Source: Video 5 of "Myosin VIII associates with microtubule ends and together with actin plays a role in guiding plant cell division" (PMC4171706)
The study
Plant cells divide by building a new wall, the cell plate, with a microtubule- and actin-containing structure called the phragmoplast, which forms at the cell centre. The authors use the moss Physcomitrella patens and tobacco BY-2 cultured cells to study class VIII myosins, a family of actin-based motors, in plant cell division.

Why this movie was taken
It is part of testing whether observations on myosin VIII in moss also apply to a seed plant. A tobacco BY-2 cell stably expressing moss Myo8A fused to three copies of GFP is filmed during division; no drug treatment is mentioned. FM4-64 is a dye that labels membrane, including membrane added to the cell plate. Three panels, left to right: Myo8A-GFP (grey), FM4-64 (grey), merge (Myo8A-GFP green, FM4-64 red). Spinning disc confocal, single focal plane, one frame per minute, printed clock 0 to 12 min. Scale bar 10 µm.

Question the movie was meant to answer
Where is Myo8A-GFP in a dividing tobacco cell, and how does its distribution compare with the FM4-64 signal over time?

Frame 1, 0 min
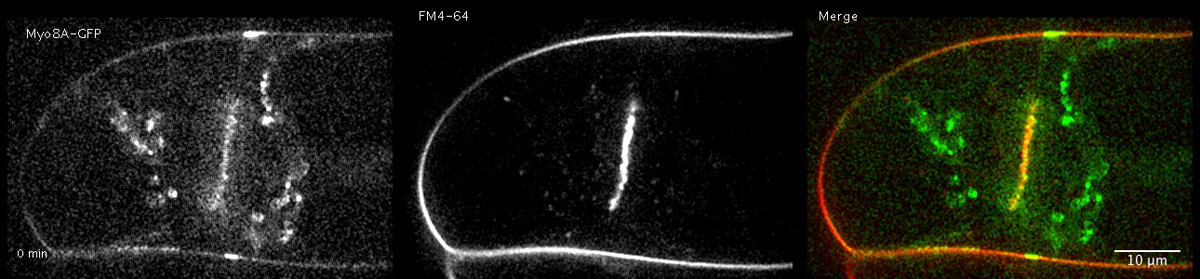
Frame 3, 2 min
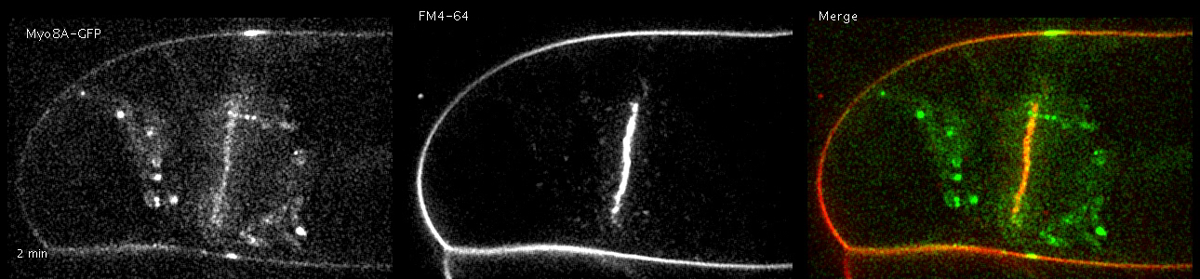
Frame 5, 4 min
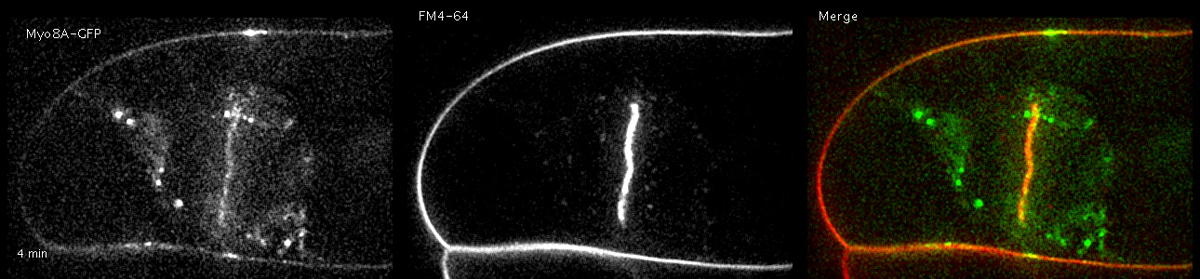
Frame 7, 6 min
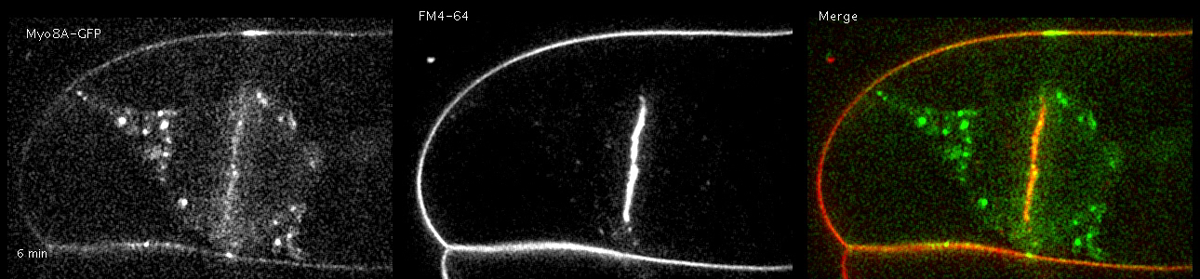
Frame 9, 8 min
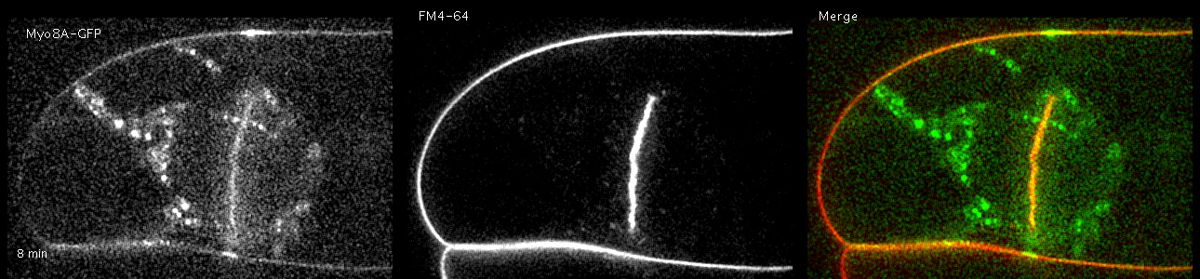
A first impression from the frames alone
The division apparatus shifts toward the patch plane in the same minutes that Myo8A fills the lower gap. Seen: from 3 to 5 min the plate and the beaded cytoplasm on both its sides move together by more than 1 µm toward the line joining the cortical patches, while cell outline and patches stay put. Diffuse Myo8A-GFP in the lower gap rises clearly at 5 min and remains. Known: phragmoplasts can correct their position late in cytokinesis, and actin can link the edge to the cortex. Inference: first contact of the phragmoplast edge with the cortex may pull the complex into line. Streaming or vacuole movement could instead carry it there and bring the edge within reach. One frame per minute cannot order the two events.

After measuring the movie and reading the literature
Dividing structure slides toward its target site
In the one dividing tobacco cell filmed, the new wall and the material on both sides of it slid together about 1.5 micrometres toward the marked division site over two frames, while myosin signal filled the gap below the wall; what caused the slide was not tested.

What could not be tested comes first. This is one cell, one plane and one event (1 of 1 tobacco division movie). Nothing here images actin, microtubules or tension, and no cutting or inhibitor was applied. The cause is therefore open.

A plant cell builds its new wall from the middle outward and must meet the parental wall at a site chosen before mitosis. In this tobacco cell that site is marked by two steady Myo8A patches, and the young plate starts about 2.5 µm to one side of the line between them.

The observation is real. From 0 to 3 min the plate hardly moves relative to that line. It then steps 0.64 and 0.87 µm toward it and pauses. Cytoplasm on both sides moves the same way, though the right side is noisy, and one bead moves 11 px and stops. Walls move by at most about a pixel and the patches show no matching net motion, so this is not drift.

The lower gap fills abruptly. Background-subtracted Myo8A is 32-43 at 2-4 min and 91 at 5 min. Sliding the previous frame by the measured motion predicts only 52-65. FM4-64 rises there too, which fits arrival of the phragmoplast edge rather than a myosin strand alone.

Which came first? In raw counts some 40% of the shift precedes the clear fill. After division by nuclear signal, however, the gap already rises at 4 min, and its upper part is then at its 5 min level. The first reader was largely right that the order cannot be settled.

Later frames do not favour pulling. From 7 to 9 min the plate moves a further 0.74 µm while neither gap fills further. Upper rows move slightly more than lower rows, so there is no fixed pivot at the lower end. The lower wall tilts rather than clearly bending inward.

I favour ordinary whole-complex repositioning that brings the edge within reach (about 55%) over contact-driven pulling (about 25%); both are inference.

The paper says midzone Myo8A eventually reaches cortical Myo8A and proposes actin-myosin guidance, but in the text read it does not report this shift. Figure 4D dates movie frames 7 and 13 at 12 and 24 min, double the movie clock, so speeds are uncertain twofold. Cell-plate tilt correction in BY-2 cells was described earlier, and guidance after first contact is known in maize. The four moss movies opened cannot test it. What is left as new is one measured translation that coincides with one-sided gap filling.

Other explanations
1. Contact or a bridge pulls the complex into line (first reader), about 25%.
For: coincidence of the larger step with the fill; normalised rise at 4 min; pause afterwards.
Against: raw order; no actin or tension imaged. A pivot about an anchored lower end is not supported: from 6 to 9 min the upper rows moved 1.1 µm but the lower rows also moved 0.8 µm, and the upper end then drew back (+0.50 to +0.01 by 12 min). The lower wall at x = 200 moved from 235 to 231 px over the movie, but the same wall moved outward at x = 300 (245 to 247), so it tilted and is not clear evidence of inward pull.

2. Passive vacuole or streaming push without guidance, about 15%. Strands are remodelled throughout and the right cytoplasm jitters. One event pointing the right way cannot exclude chance.

3. Focus change, about 5% for the shift. A compact bead moves with the plate and the outline is steady, but a midplane outline is insensitive to small z steps. It could contribute to the sudden fill and to the 5 min dip.

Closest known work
Nearest opened: PMC1087477 (passages): in tobacco BY-2, tilted cell plates are corrected during cytokinesis, with microtubules from former spindle poles in a geometry matching navigation and tilt correction. Same: late repositioning in the same cell type. Left as new: a measured translation of plate plus flanks toward Myo8A patches, coinciding with one-sided gap filling, in one cell.

PMC4171706 (source): same molecules and edge-cortex link proposed; no whole-complex movement reported.

PMC10291019 (passages): summary of maize myosin XI OPAQUE1, needed for guidance after first contact. Different myosin; misguidance in a mutant.

PMC2490694 (passages): actin disruption slows BY-2 plate completion; no shift in passages read.

PMC4410512 (passages): review citing the source model.

Not opened: PMC11234383 (search result only); PMC10118269 (not available).

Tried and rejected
- Stage drift: rejected, walls moved at most about 1 px at 3-5 min and patches showed no matching net motion.
- Gap fill as carried-over haze alone: rejected, 52-65 predicted against 91.
- Gap fill as overall brightening: unlikely, normalised value still rises 1.7 to 3.3 and upper gap does not rise.
- My first draft said the lower end stayed fixed while the upper end swung. A check contradicts this (lower rows moved 0.8 µm at 6-9 min); withdrawn, as is the wall-pulling hint.
- My first draft said the motion precedes the fill; narrowed to raw counts only.
- Video 7 tilt change: mask includes a projected ring, not evidence. Video 9 trace: noisy, slow drift, no comparable step.
- First FM overlay: misaligned, replaced.

